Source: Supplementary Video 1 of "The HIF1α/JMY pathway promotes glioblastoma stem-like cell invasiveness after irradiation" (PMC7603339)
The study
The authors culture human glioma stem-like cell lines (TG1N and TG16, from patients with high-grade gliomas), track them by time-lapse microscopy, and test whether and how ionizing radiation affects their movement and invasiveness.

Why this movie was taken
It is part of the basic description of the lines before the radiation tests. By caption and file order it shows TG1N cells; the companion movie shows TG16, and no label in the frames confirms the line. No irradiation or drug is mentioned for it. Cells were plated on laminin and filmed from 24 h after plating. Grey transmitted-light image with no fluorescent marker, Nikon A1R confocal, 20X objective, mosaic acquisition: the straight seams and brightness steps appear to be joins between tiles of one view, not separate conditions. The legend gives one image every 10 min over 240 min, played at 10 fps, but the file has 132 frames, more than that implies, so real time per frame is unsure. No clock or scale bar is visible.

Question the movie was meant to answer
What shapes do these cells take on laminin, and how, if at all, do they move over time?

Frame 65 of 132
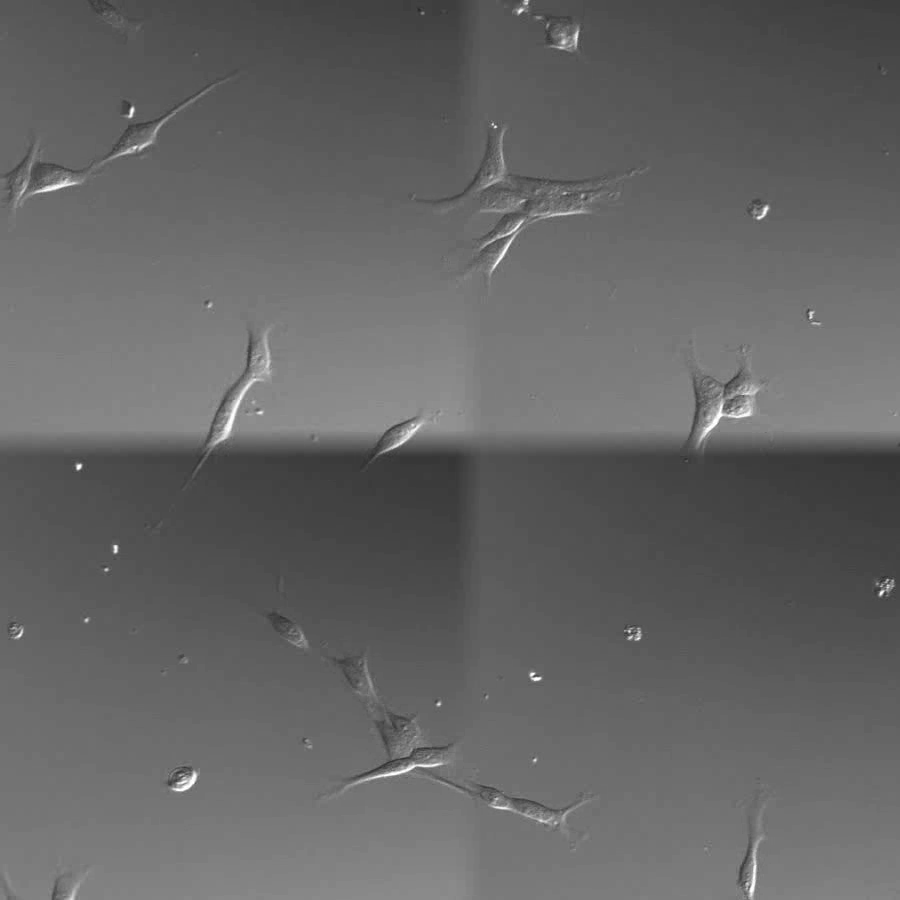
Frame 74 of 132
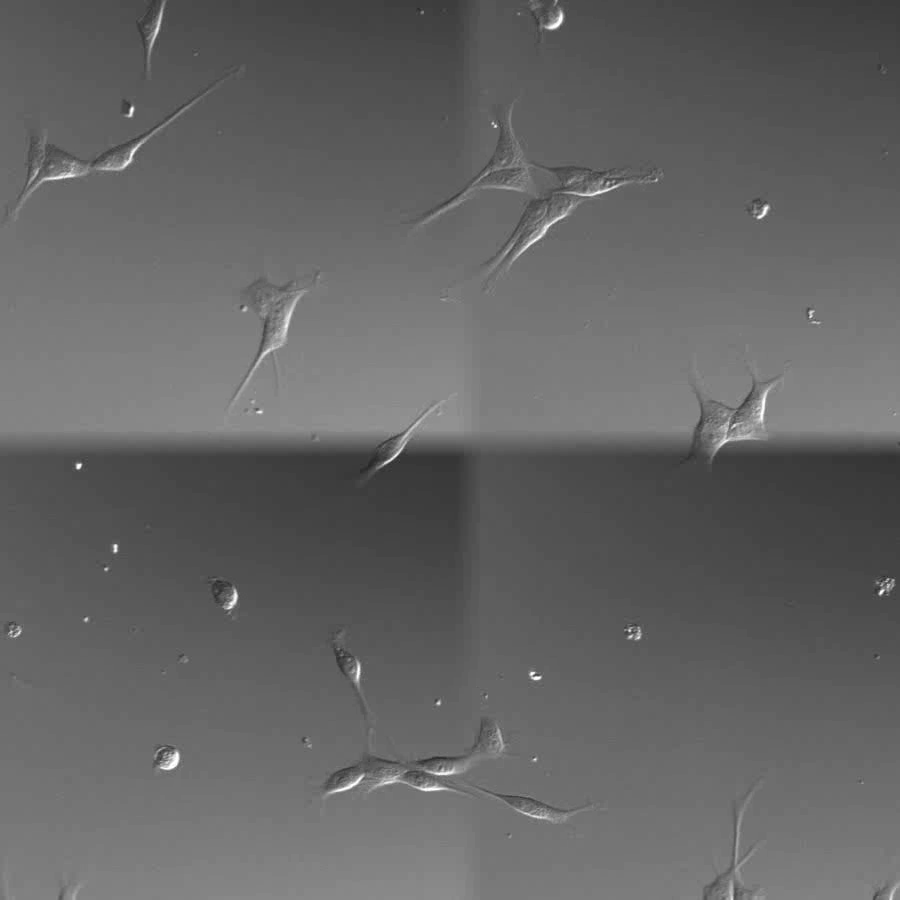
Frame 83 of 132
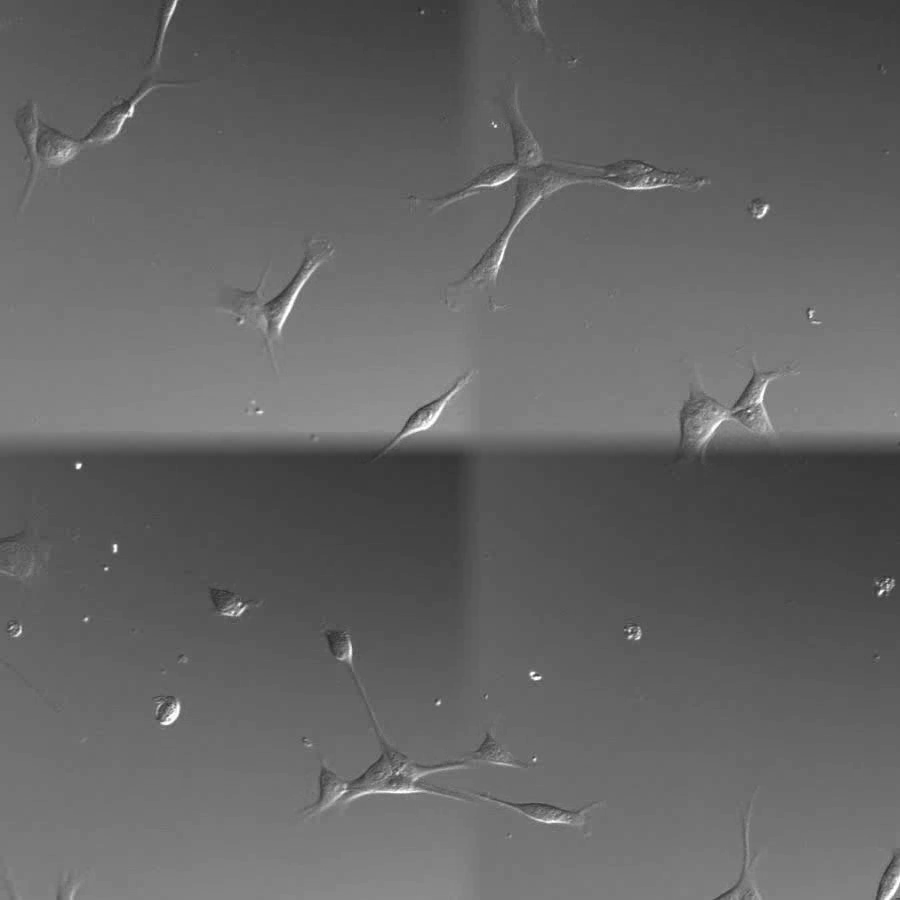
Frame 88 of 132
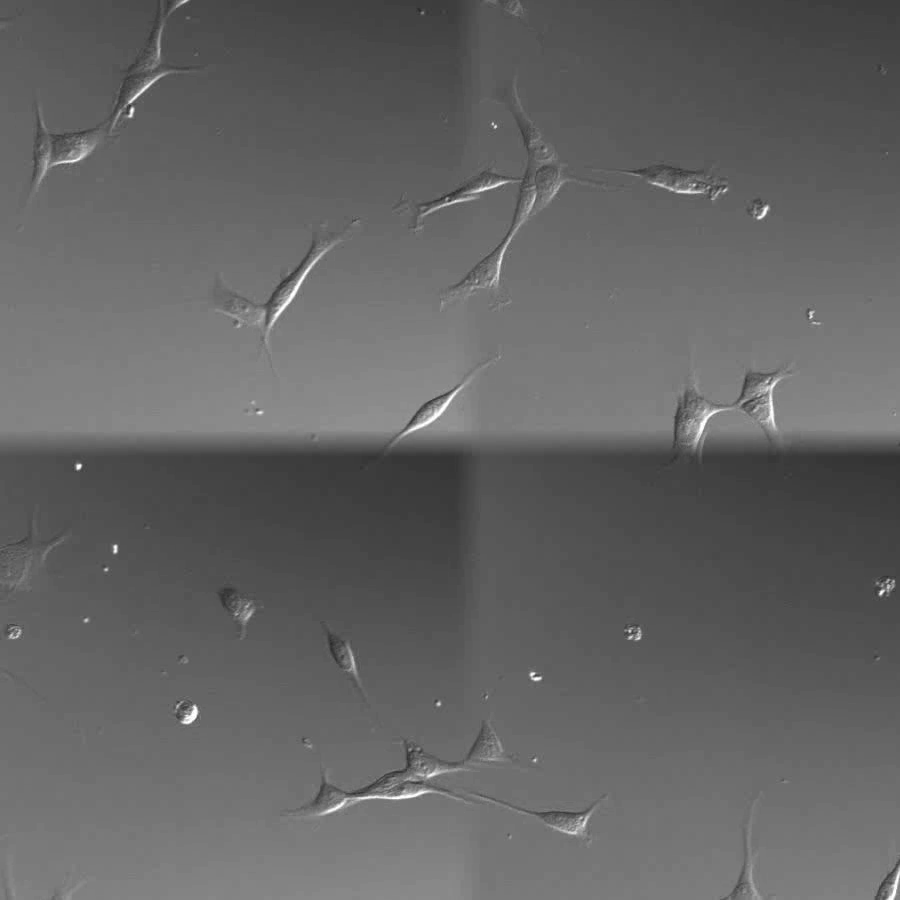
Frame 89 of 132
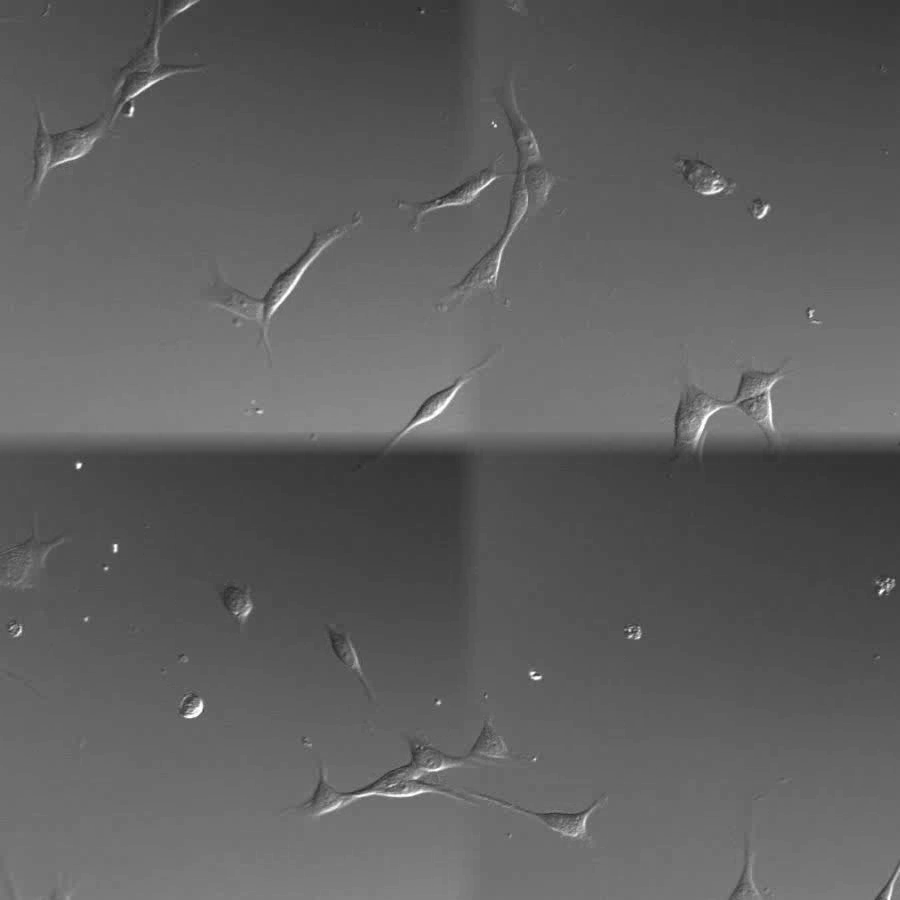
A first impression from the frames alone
The lone spindle shuttles along one nearly fixed line, close to the axis of its former pair. Seen: across several reversals (near 71, 77, 93 and 114) the cell moves forward and back along nearly the same diagonal and does not turn to a new heading. That diagonal resembles the axis of the tip-to-tip pair it came from (42-53). Inference: front identity is unstable while the axis is stable, so polarity may have two separate memories. The axis could be kept by residual adhesions, a self-deposited track, retraction fibres or a stable microtubule array. The notes record the reversals but not the conserved axis.

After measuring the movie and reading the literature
A spindle cell reverses without changing axis
In one movie, one glioma stem-like cell reversed direction four times along almost the same line before forking onto a steeper heading; several other cells held their axis about as steadily over shorter spans, so a stable axis is not special to it.

What speaks against a special finding comes first. A steady axis is not peculiar to this cell: over 20 frames, 3 of 8 comparator tracks held theirs about as well, as did a TG16 spindle followed for 63 frames. The cell also leaves its line. From frame 115 its upper process forks, a steeper branch wins, and the axis reaches 56 degrees by frame 132. The tests that would separate a memory from ordinary bipolar shape, imaging adhesions, microtubules or deposited matrix, cannot be run on these movies.

The shuttling itself is real in one cell. Followed from frame 57, its long axis stayed at 41 +/- 4 degrees while the soma turned back at frames 71, 77, 93 and 112. Over frames 64-118 it covered 133 pixels along the line and 21 across. Drift was mostly below one pixel per frame. I did not apply the same turning-point test to other cells, so how common the full shuttle is remains unknown.

Descent from the pair is not simple. Between frames 56 and 57 the pair springs apart and both members round up. The upper respreads at 46-51 degrees, near the pair's 42-51; the other almost at right angles. One of two is no evidence for inherited polarity. Simulated free rotation matched this cell's steadiness in 0-2.3% of runs, but the simulation overstates rotation and the cell was chosen for its behaviour.

The plainest account is two opposed adherent processes competing: the rear one stays on the line and becomes the next front, and a turn comes when a pole branches. The processes and the branch are seen; their causal role is inferred, from cells on printed lanes. A self-laid footprint, as shown for MDCK cells, fits all four turning points, but large excursions partly guarantee that, and both lower turns lie inside ground the pair had covered. No scratch is visible and field alignment is weak, though invisible coating anisotropy remains possible. At frame 93 a neighbour is near, with a gap visible; at 77 and 112 none is.

The source paper reports bipolar shape, speed, MSD and directionality ratio, not reversals or axis. What is left as new is one glioma stem-like cell reversing like a lane-confined cell without a visible lane. The authors' 223 tracked TG1N controls, analysed for axis and heading separately, would show whether it is general.

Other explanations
1. Ordinary slow rotation of elongated cells plus choosing the best example. For: 3 of 8 comparator tracks were about as steady over 20 frames, and a TG16 spindle over 63 frames. Against: free-rotation nulls of 0-2.3%, biased as noted. Compatible with the best explanation; it is why interest is low.
2. Self-deposited footprint (about 0.2, may act together with the best explanation). For: 4 of 4 reversals were at or slightly beyond the soma's earlier span since frame 58 (38 vs 25; -12 vs -6; 110 vs 72; -22 vs -20). Against: large excursions partly guarantee this; both lower reversals lie inside ground the pair had covered (s = -80 to -133). Test needed: matrix staining or conditioned substrate; cannot be run here.
3. Invisible scratch, laminin streak or debris anchor (about 0.1). For: an earlier cell there also settled towards this axis; debris at (440,412) is touched by the tip. Against: median image shows only seam and debris; the cell passes the debris and later leaves the line; alignment elsewhere is weak (order 0.14). Coating anisotropy cannot be tested.
4. Axis memory inherited from the pair (about 0.05). 1 of 2 cells kept the axis; residual tip adhesion could explain the one match.
5. Contact-triggered reversal. At 93 a neighbour is near but a gap is visible; no neighbour is near at 77 or 112.
6. Imaging artefact or drift: under 0.02.

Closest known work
Nearest opened: PMC8257581 (passages): MDCK and Caco2 cells oscillate on 1D fibronectin lanes and reverse at edges of visited ground because of deposited footprints; footprints also affect 2D trajectories. Same: repeated reversals with growing range. Differs: imposed lanes and epithelial cells.
PMC11062138 (passages): review of mesenchymal cells on 1D lanes with two-ended protrusions and spontaneous reversals; says U251 glioma cells in 2D lacked persistence. Differs: axis set by the lane.
PMC13606977 (passages): glioblastoma-derived GDC40 cells on laminin have stable adhesions and aligned protrusive forces; the passages read do not describe repeated reversal on one axis.
PMC7044427 (passages): glioblastoma stem cells; no axis or reversal result in the passages returned.
Found, not opened: PMC7153896 (microlane pole-to-pole motion), PMC10431708 (fibroblast tracks).
What is left as new: one glioma stem-like cell doing this without a visible lane.

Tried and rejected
Drift or splice as cause. Visible scratch in the temporal median. Strong field-wide alignment. Simple inheritance from the pair: 1 of 2. Footprint-edge rule as proof: 4 of 4 fit but partly guaranteed, and both lower turns contradict it once pair ground is counted. My earlier claim that this cell was unusually steady: narrowed, because 3 of 8 comparator tracks match over 20 frames. Limits: comparator tracks are short and few because tracking breaks at contacts; tracking in frames 1-15 found nothing usable, and a first TG16 seed failed. Not run: turning-point test on all other cells, and axis-versus-heading correlation across many cells. Not possible here: adhesion, microtubule or matrix imaging. Searches found no direct match.

